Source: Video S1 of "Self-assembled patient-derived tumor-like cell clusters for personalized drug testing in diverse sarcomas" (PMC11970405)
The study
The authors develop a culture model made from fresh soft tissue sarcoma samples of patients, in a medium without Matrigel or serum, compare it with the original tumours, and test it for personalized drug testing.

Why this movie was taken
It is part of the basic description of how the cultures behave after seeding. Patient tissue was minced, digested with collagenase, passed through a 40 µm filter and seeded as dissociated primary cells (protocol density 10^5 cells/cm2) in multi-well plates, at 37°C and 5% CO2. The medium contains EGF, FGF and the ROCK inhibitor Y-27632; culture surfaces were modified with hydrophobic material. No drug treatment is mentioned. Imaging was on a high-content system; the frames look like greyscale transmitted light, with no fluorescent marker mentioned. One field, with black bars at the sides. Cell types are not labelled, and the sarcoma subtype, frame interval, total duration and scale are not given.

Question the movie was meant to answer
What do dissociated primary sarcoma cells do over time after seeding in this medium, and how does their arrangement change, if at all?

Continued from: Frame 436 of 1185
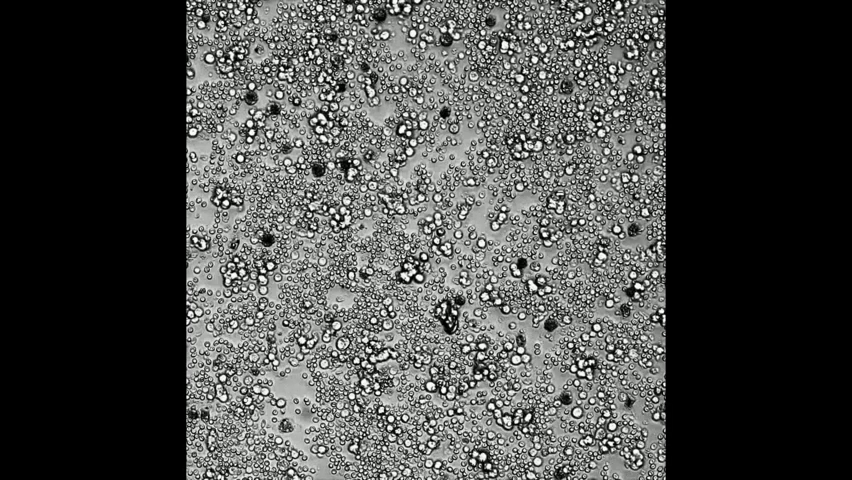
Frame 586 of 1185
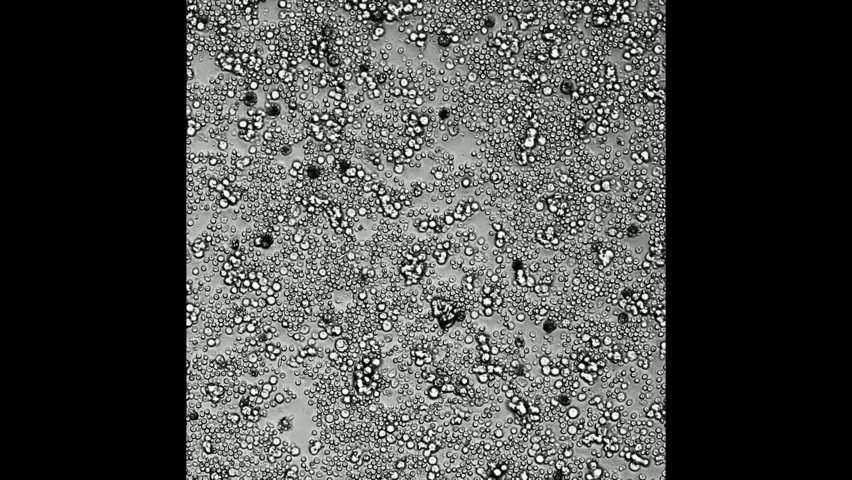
The larger cells now behave as bonded aggregates that turn and merge as units, though some bonds still fail. Over ten real steps, the central clump rolls over and its captured dark cell goes round with it, from the upper right over the top and then down past the right side to the lower edge, with one brief gap early on. That cell is therefore probably attached, not merely resting there. The clump was present from the start and has banded, fibre-like contents, so the bond could be to leftover matrix rather than cell to cell. Below and left of the clump, a bright rod-like group swings around repeatedly, stays beside a neighbouring cluster, then is drawn into one dense, upright aggregate. Growing contacts, probably cadherin-like, could zip such groups together.

The group above the clump persists with partly merged borders, and compact bodies form toward the upper right and lower right. Yet the large left rosette opens into a loose chain at the last step, so rounding up is still reversible.

Small discs remain mostly single. The disc-free patch around the faint curved body narrows from over four discs across to about three. The stubby granular cell on the left rounds up, consistent with a spread cell retracting. By contrast, the dark crawling cell draws in its process, heads outward and leaves the field at the right edge about frame 496.

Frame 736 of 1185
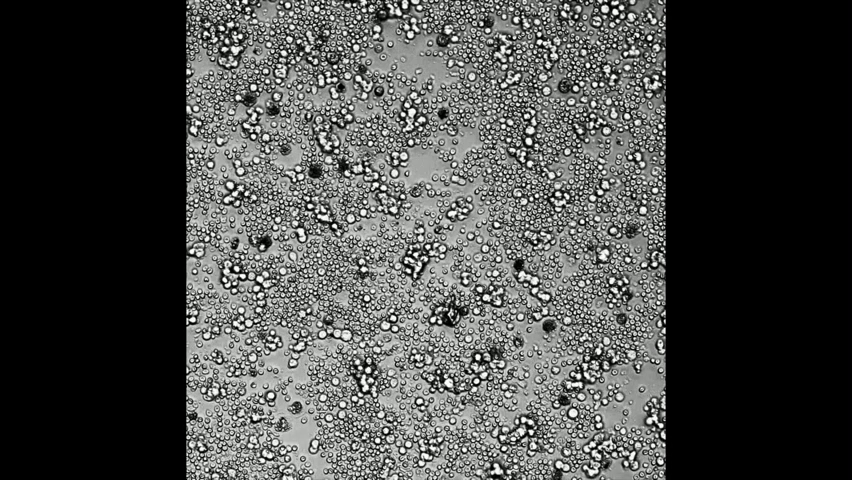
The larger cells are now building bigger aggregates by merging groups, not just by capturing single cells. Over ten real steps, a small group drifts against the cluster above the central clump and stays, and the two become one branched body with partly merged borders. Below and right of the clump, separate groups link into a curved chain, which then shortens into two denser masses. A dark cell, probably one that lay nearby, ends against one of them. Persistent cell–cell contacts, likely cadherin-like, would explain this.

The central clump keeps its captured dark cell, supporting a real bond. Yet the left rosette re-forms and then splits, the bright body toward the upper right opens into a chain, and the dense lower-left aggregate repeatedly changes shape, so junctions are still being remodelled or broken.

Small discs crowd inward and the patch around the faint curved body shrinks to between two and three discs across, with the body itself harder to see. A flat cell slowly retracting, or discs sliding over it, would both fit. A dark crawling cell, probably the one that left earlier, comes in at the right edge and works its way along the lower-right groups toward the bottom of the field, with a thin process visible at first.

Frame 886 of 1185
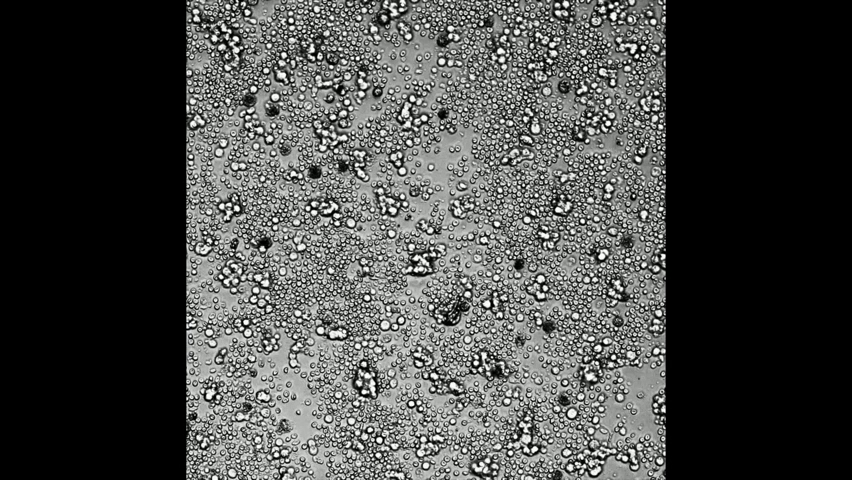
The larger cells are turning branched chains into fewer, more compact aggregates, with weak bridges failing as stronger contacts are kept. Over ten real steps, the two linked masses below and right of the central clump part. The right-hand mass draws in around its dark cell, which moves with it from the upper edge to the lower side, so that cell is probably bonded. A chain resting against another dark cell, farther right, detaches and gathers into a rosette while the dark cell stays put, showing that contact was only passive.

The dense lower-left aggregate now holds a compact outline, and loose groups on the left become rosettes again. Rounding of these groups fits cell–cell adhesion, perhaps cadherin-based, winning over substrate adhesion; residual cortical tension may help, though turning can also change a group's outline.

The clump keeps its dark cell and ends with bright cells against its upper edge, an untested capture. Small discs remain mostly single, and they now close over nearly all of the bare patch left of the clump, so whatever held them off has retracted or been covered.

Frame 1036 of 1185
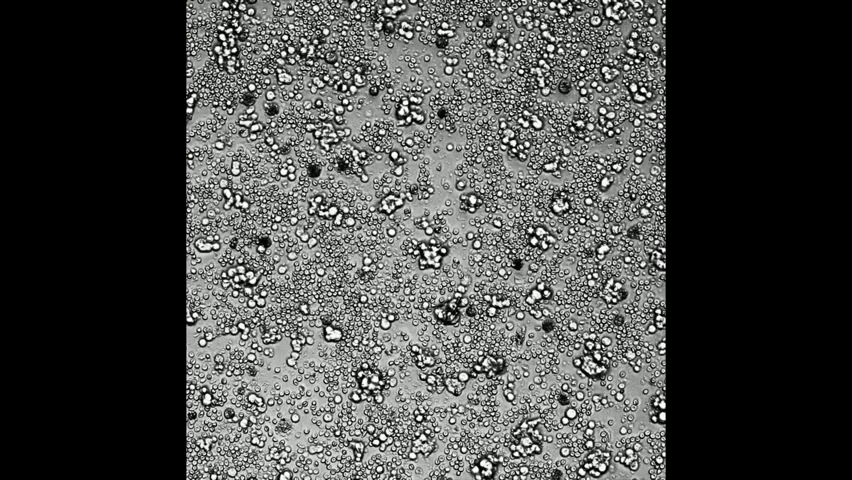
The larger cells keep turning loose groups into rounded aggregates, although some groups still come apart. Over ten real steps, spheres right of and above the central clump join into an upright column, then shorten into a rosette. The cluster above the clump and the branched group farther up also become more compact. Near the right and lower right, branched groups draw in their side chains. Enlarging cell–cell contacts, perhaps cadherin-based, would favour this rounding where substrate adhesion is weak, though turning can also make groups look compact.

The clump's upper bright cells persist through repeated steps, supporting that capture. The dark cell in the mass below and right also stays with it through more turning, while most isolated dark cells stay put.

Bonding remains uneven: a left rosette opens into a chain, and the dense lower-left aggregate becomes broader with more distinct cells, so its compact outline was not final. Small discs stay single, but they are now packed closely and far more of them keep their places between time points than early on, so crowding is slowing their reshuffling. No newly spread cell is evident.

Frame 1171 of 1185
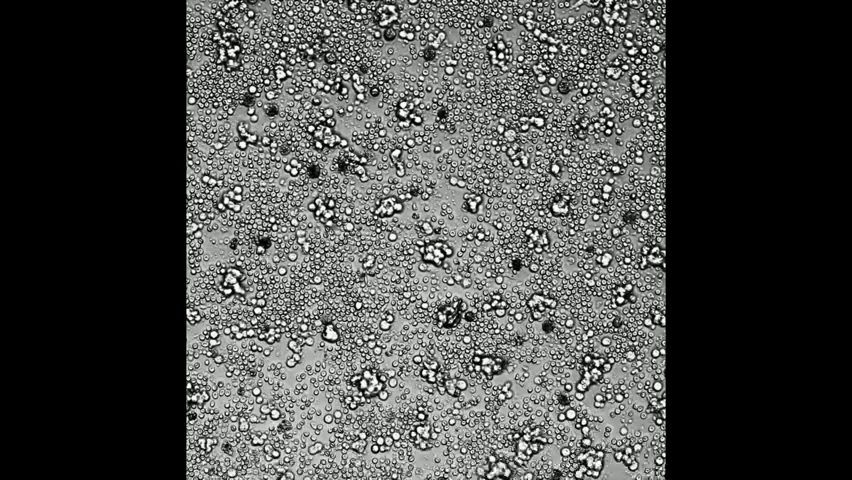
The larger cells end the movie as many small, bonded aggregates that are still being remodelled. Over nine real steps, two loose chains on the left gather into rosettes and the broad group below them draws into a narrower body with merged outlines. The dense lower-left aggregate, which had broadened, rounds up again. Stronger cell–cell contacts, perhaps cadherin-based, would favour compaction.

That state is not secure: the compact aggregate toward the lower right lasts through several steps, then opens into an upright, branched chain. The central clump's dark cell stays beside it but a narrow gap now separates them, and the bright cells projecting from the clump's upper edge are gone, either shed or folded in, so both captures are less certain than I said. The mass below and right lengthens while keeping its dark cell.

Small discs remain single, so aggregation is probably selective for larger, adhesive cells. At the upper edge, a pale body tapering to a thin point appears, changes outline from step to step and lies along a strip that discs leave bare. It is therefore more likely a spread, spindle-like cell than a fibre. No single spheroid has formed.

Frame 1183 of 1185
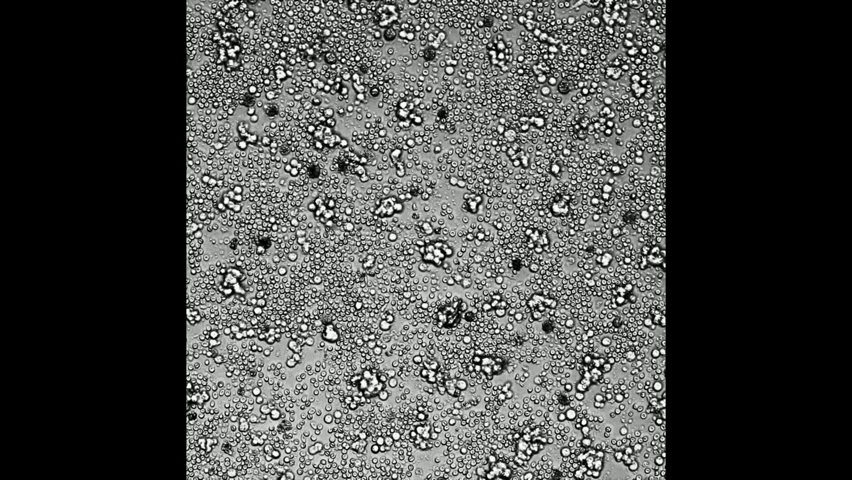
The culture shows no biological change over this last interval. Even the small loose discs, which changed neighbours at every real step, hold exactly the same positions, so the movie is ending on a held time point rather than on cells that have become anchored or reached a stable arrangement.

The final state therefore adds no new test of any bond. The opened chain toward the lower right stays unresolved, and the tapered body at the upper edge, probably a spindle-like cell, is unchanged.

Taken together, the movie shows dispersed, rounded cells becoming many small aggregates while the small discs stay mostly single and a few cells spread or crawl. Selective cell–cell adhesion with little hold on the substrate is the likeliest cause for most cells, with chance encounters feeding it. Which molecules bind them, whether division adds any cells, and whether the aggregates are tumour, stroma or both cannot be told without labels.

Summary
Collagenase has stripped these tumour cells of their matrix, leaving a mixed population of rounded cells that can settle and bind one another, while only a few gain a hold on the substrate. No frame interval is given; the movie is 79 time points, each held for 15 frames, so times are frame numbers only. From frames 1 to 166, cells sediment and reshuffle passively; small discs fill the focal plane and most chains dissolve. From about frames 166 to 436, larger cells gather into groups that increasingly outlast reshuffling and round into rosettes. By frame 586 some groups turn as units. Thereafter aggregates merge, compact and sometimes reopen, ending as many small, irregular clusters among single discs by frame 1183. A minority behaves differently: from about frame 46 one dark cell flattens, then crawls with long thin processes. As the layer fills, reshuffling slows: beyond chance, about 2% of cell centres keep their place at the first step and about 40% at the last ones. After the first steps no field-wide drift is measurable, so encounters probably come from local jostling and perhaps cell movement, and cell–cell adhesion retains some. EGF, FGF and ROCK inhibition may aid survival, but their effects are not tested here.

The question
The movie answers this partly. The arrangement clearly changes: dispersed, round cells in frames 1–61 become loose groups by frames 166–436 and many multicellular aggregates by frames 586–1183. Larger cells aggregate, while small discs stay mostly single. Spreading is rare but real. A dark cell toward the lower right extends and retracts processes and crosses several of its own diameters before leaving at the right edge about frame 496; a pale spindle on the left lengthens and then retracts; a disc-free patch left of the clump and a tapered body at the upper edge are probably flat cells too. The best evidence for bonding is groups that keep their members while turning or changing shape, such as the short chain that folds into a rosette (frames 736–886) and the mass below the clump that carries a dark cell. The central clump also turns with a dark cell, but it was there from the start, may be undissociated tissue, and a gap opens beside that cell at the end. Aggregates remain small and partly reversible, and no single large spheroid forms. Division is not identified. Without labels, scale or timing, the movie cannot show whether the aggregates are tumour cells, whether they proliferate, or how fast they form.

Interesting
1. Small discs stay single even when packed around aggregates. They may be red cells or lymphocytes lacking the right adhesion molecules, so aggregation would select for certain cell types. I am fairly sure of the behaviour, less of identity. CD235a, CD45 and tumour-marker staining, or red-cell lysis before seeding, would test this.

2. Dark granular cells do not all behave alike. Most of those that can be followed from frame 61 shift by less than about one diameter, a few join aggregates and turn with them, and at least one flattens and crawls. Macrophages are a major immune component of sarcomas [PMC7961818] and could account for the crawler, with dense or dying cells among the still ones. The crawling is clear; the identity is a guess. ROCK inhibition lowers contraction yet increases wound-closure migration of hepatic stellate cells [PMC9888688], so Y-27632 might favour such long processes. CD68, iron and viability stains, and imaging without Y-27632, would test this.

3. Aggregates compact, then reopen, as the lower-right one does between frames 1036 and 1171. Junctions may be too weak to mature, perhaps because cadherins cut or lost in dissociation return slowly, as N-cadherin does in fibroblasts after trypsin [PMC7787963], or because ROCK inhibition lowers contractility. Reopening is fairly secure; the mechanism is a guess. Y-27632 washout, calcium chelation or cadherin blocking, with labelled cells imaged in three dimensions, would test this.

